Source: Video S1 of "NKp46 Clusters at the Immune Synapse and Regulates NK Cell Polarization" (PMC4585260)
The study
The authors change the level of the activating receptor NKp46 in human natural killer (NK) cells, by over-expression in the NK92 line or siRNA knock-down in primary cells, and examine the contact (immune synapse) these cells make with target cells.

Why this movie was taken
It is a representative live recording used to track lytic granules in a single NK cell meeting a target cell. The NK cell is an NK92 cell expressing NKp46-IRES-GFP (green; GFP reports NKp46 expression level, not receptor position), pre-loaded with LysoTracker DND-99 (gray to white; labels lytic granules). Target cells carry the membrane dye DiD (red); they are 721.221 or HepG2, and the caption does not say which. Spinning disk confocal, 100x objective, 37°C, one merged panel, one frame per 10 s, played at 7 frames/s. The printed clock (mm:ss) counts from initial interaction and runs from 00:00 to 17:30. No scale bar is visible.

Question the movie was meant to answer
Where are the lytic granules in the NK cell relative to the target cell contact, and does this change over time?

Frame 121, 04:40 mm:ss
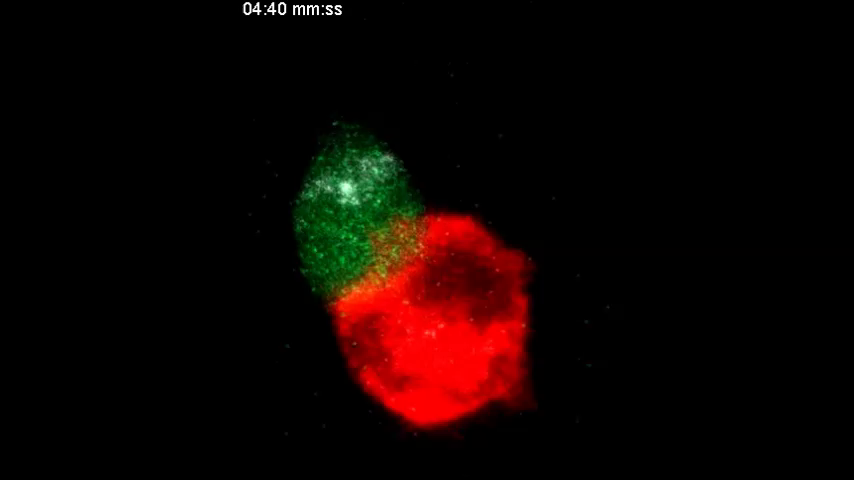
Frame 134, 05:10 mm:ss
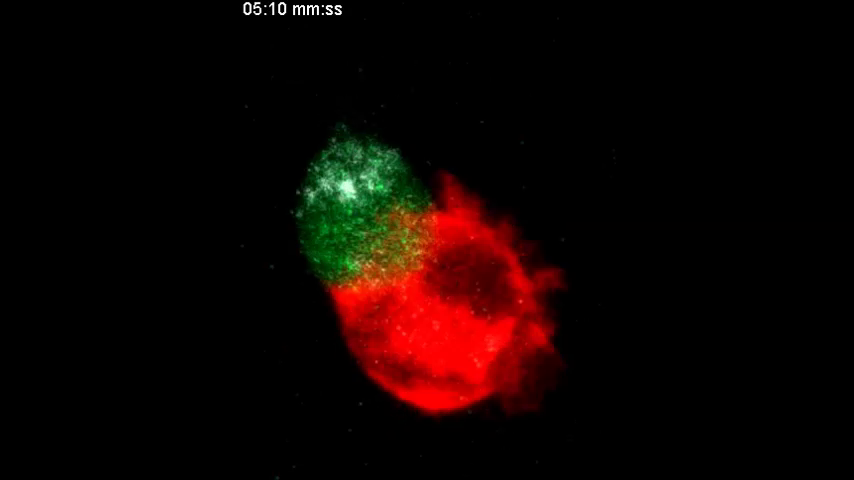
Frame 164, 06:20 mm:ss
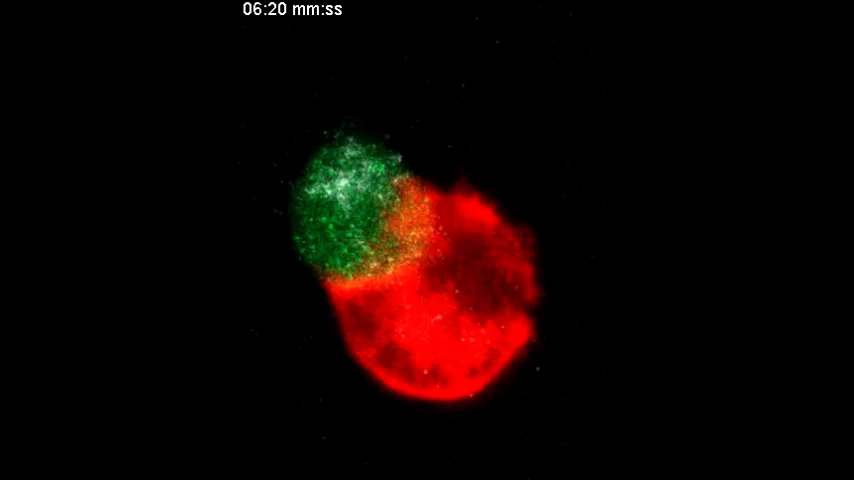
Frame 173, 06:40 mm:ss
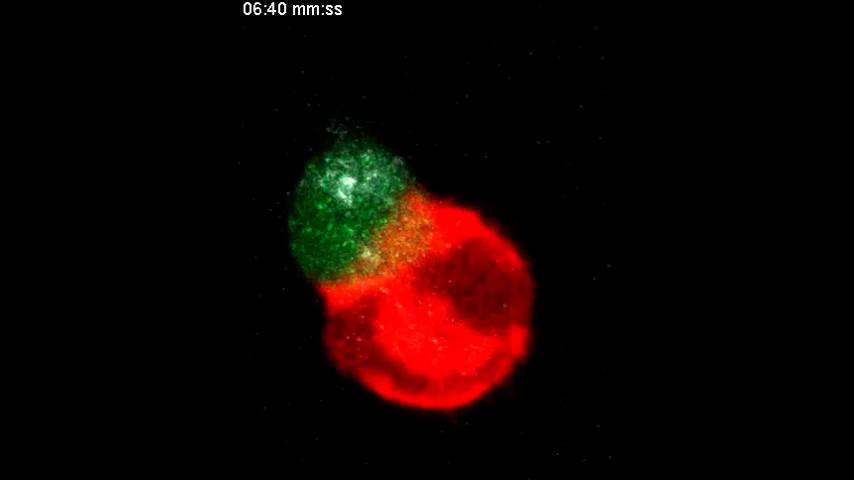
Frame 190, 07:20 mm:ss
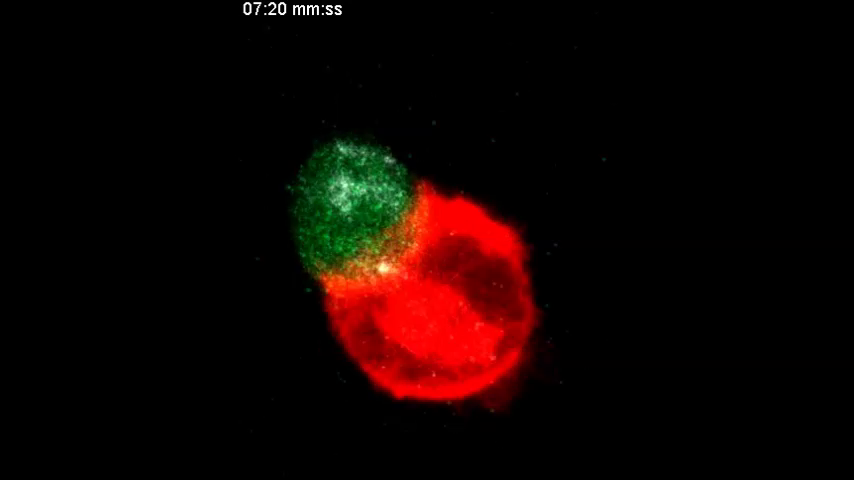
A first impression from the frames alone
The target turns its DiD-rich interior toward the synapse before the NK cell delivers its main granule load. Seen: at 02:50-04:00 the DiD-rich mass lies deep in the target and a DiD-poor region, probably the nucleus, sits behind the upper contact. From about 04:40 to 06:40 a DiD-rich bridge joins the mass to the contact. By 09:30-10:00 the mass is a broad wedge against the synapse with DiD-poor regions on both sides. The strongest NK granule accumulation comes only at 11:10-12:00. Inference: the target may polarize its own endomembranes, and perhaps its centrosome, toward the NK cell first, as a response to adhesion rather than to lytic attack. Whole-cell rolling or a change of focal plane could give the same picture.

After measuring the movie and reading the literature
Target cell's inner membranes shift toward killer cell
In the one cell pair filmed, the dye-rich inside of the target cell extends to the contact with the killer cell before the killer's granules gather there, but it starts no earlier than the granules begin to approach, its bulk moves only when they arrive, and tilting of the target cannot be excluded.

When an NK cell attacks, attention usually goes to its granules. In the one conjugate filmed (1 of 1; no control), the target's interior also changes. The decisive tests, namely surface beads, a nuclear or organelle marker, a z-stack and non-lytic NK cells, cannot be run on this material, so the cause stays open.

At 3-4 min the DiD-rich interior lies deep and a dark, nucleus-like area sits behind the upper contact. DiD marks membranes generally; no organelle is identified. The first reader's picture is real but merges two events. From 4:10 a bright bridge grows from the mass to the contact, filling half a strip behind the contact by 5:10 and three quarters by about 8:00, robustly to masks. The contact sector rises from 153 to 253 by 9-10.5 min while the opposite sector stays near 235: an extension, not a turn. The bulk moves later. Its offset crosses to the synapse side at 11:00, the far strip empties after 13:00, and 91% of the bright area is proximal by 17:30.

NK granules accumulate at the contact at about 10-12 min. By matched 25/50/75% rules the bridge precedes that by about 3-6 min. But "the target first" holds only against accumulation: the raw distance of granules begins to fall at the same 4.3 min as the bridge, partly because the NK cell rounds up (6.8 min when normalised), and a granule spot touches the contact at 7:00. The bulk shift accompanies or follows granule arrival.

Is it internal movement? Image-fixed sectors fill too, so the sliding contact is not the sole cause. In-plane rolling fits poorly before 10 min; later the interior turns 20-30 degrees while the rim turns 0-10, a weak hint of internal movement. Against it, the target's area grows by a quarter exactly when the bridge starts, a bright membrane band already lines the contact, and the contact slides about 20 degrees toward the bright side. Tilt or a changed optical section remains possible.

The source paper measures only NK granules; Fig. 4A shows the 12:50 state without comment. The nearest precedent is live relocation of melanoma late endosomes/lysosomes toward CTLs within minutes; CD63 vesicles gather at the cancer side of NK-92 MI synapses, and astrocyte Golgi and MTOC polarize toward T cells. What is left as new is the relative timing in one pair: a suggestion worth re-imaging in 3D with markers, not a demonstrated response.

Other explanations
1. Out-of-plane tilt/rolling, or another optical section (about 35%). FOR: area step of a quarter just as the bridge starts; reshaping at 2:30-2:50; a late interior swing (dark area 24 degrees at 12:30 to about 272 at 17:15). AGAINST: Methods report Perfect Focus; area is steady from about 5 to 12 min while the bridge thickens. Not excluded.
2. Contact movement and target rounding (contributes; about 5% alone). Contact direction moves from about 128 to 148 degrees. AGAINST as sole cause: image-fixed sectors fill too, though 148 degrees was already brighter at the start (188 versus 139).
3. Oblique or folded contact membrane (part of phase 1). A bright contact band exists at 3:00-4:00 and the bridge begins by joining it. AGAINST as the whole: the strip 25-65 px deep fills.
4. Membrane repair or lytic injury. Fits phase 2 and the bulge at about 14:00; phase 1 begins before the first contact-borne granule spot at 7:00, though earlier unseen granules are possible.
5. Clipping or mask choice: bulk offset has the same sign at R cutoffs 170/200/230 in the trend described and the strip timing is stable to masks; rejected as the cause of the ordering.

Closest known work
PMC4785227 (opened), nearest: live spinning-disk imaging shows melanoma CD107a/GFP late endosomes/lysosomes moving to the synapse in the first minutes of CTL contact, CTL granules tracked in parallel; exocytosis follows CTL granule repolarization. Same: target endomembrane to killer contact within minutes. Differs: CTL, marked organelle, many cells; here NK92, unspecific DiD, one cell. Left as new: only the relative timing of the extension, the bulk shift and NK granule arrival in one pair.
PMC11458426 (opened): CD63 vesicles enriched at the cancer side of NK-92 MI synapses, mainly fixed; asks for single-cell tracking of whether actin or CD63 vesicles polarize first.
PMC2496894 (opened): astrocyte Golgi and MTOC polarize toward T cells, fixed.
PMC12358872 (opened): target actin and ligand clustering; no organelle timing in passages read.
PMC3149597 (opened): Golgi/recycling endosomes polarize in the NK cell.
PMC6563383 (opened): actin review. PMC10585106: abstract only.

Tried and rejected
First mask (R minus B, dilated contact) gave noisy vectors; replaced by median-filtered R with NK pixels excluded. Rigid rotation by circular correlation: 0 to -10 degrees per minute at most steps, -20 at 12:00, -40 at 2:00; long-range late best fit -150 degrees, ambiguous. Rim-versus-interior rotation: indistinguishable before 12.5 min (both 0 to -10 degrees), different later. Contact-sliding control with image-fixed sectors. "The target starts first" rejected: onset equals that of raw granule approach. Lead based on half-rise of granules near contact varies 9.7-11.7 min, unresolved for one cutoff. LysoTracker-like blue in the mass rose from about 1.8 to 8-10 of 255, dark areas stayed near 1: bleed-through or acidic compartments, not used.

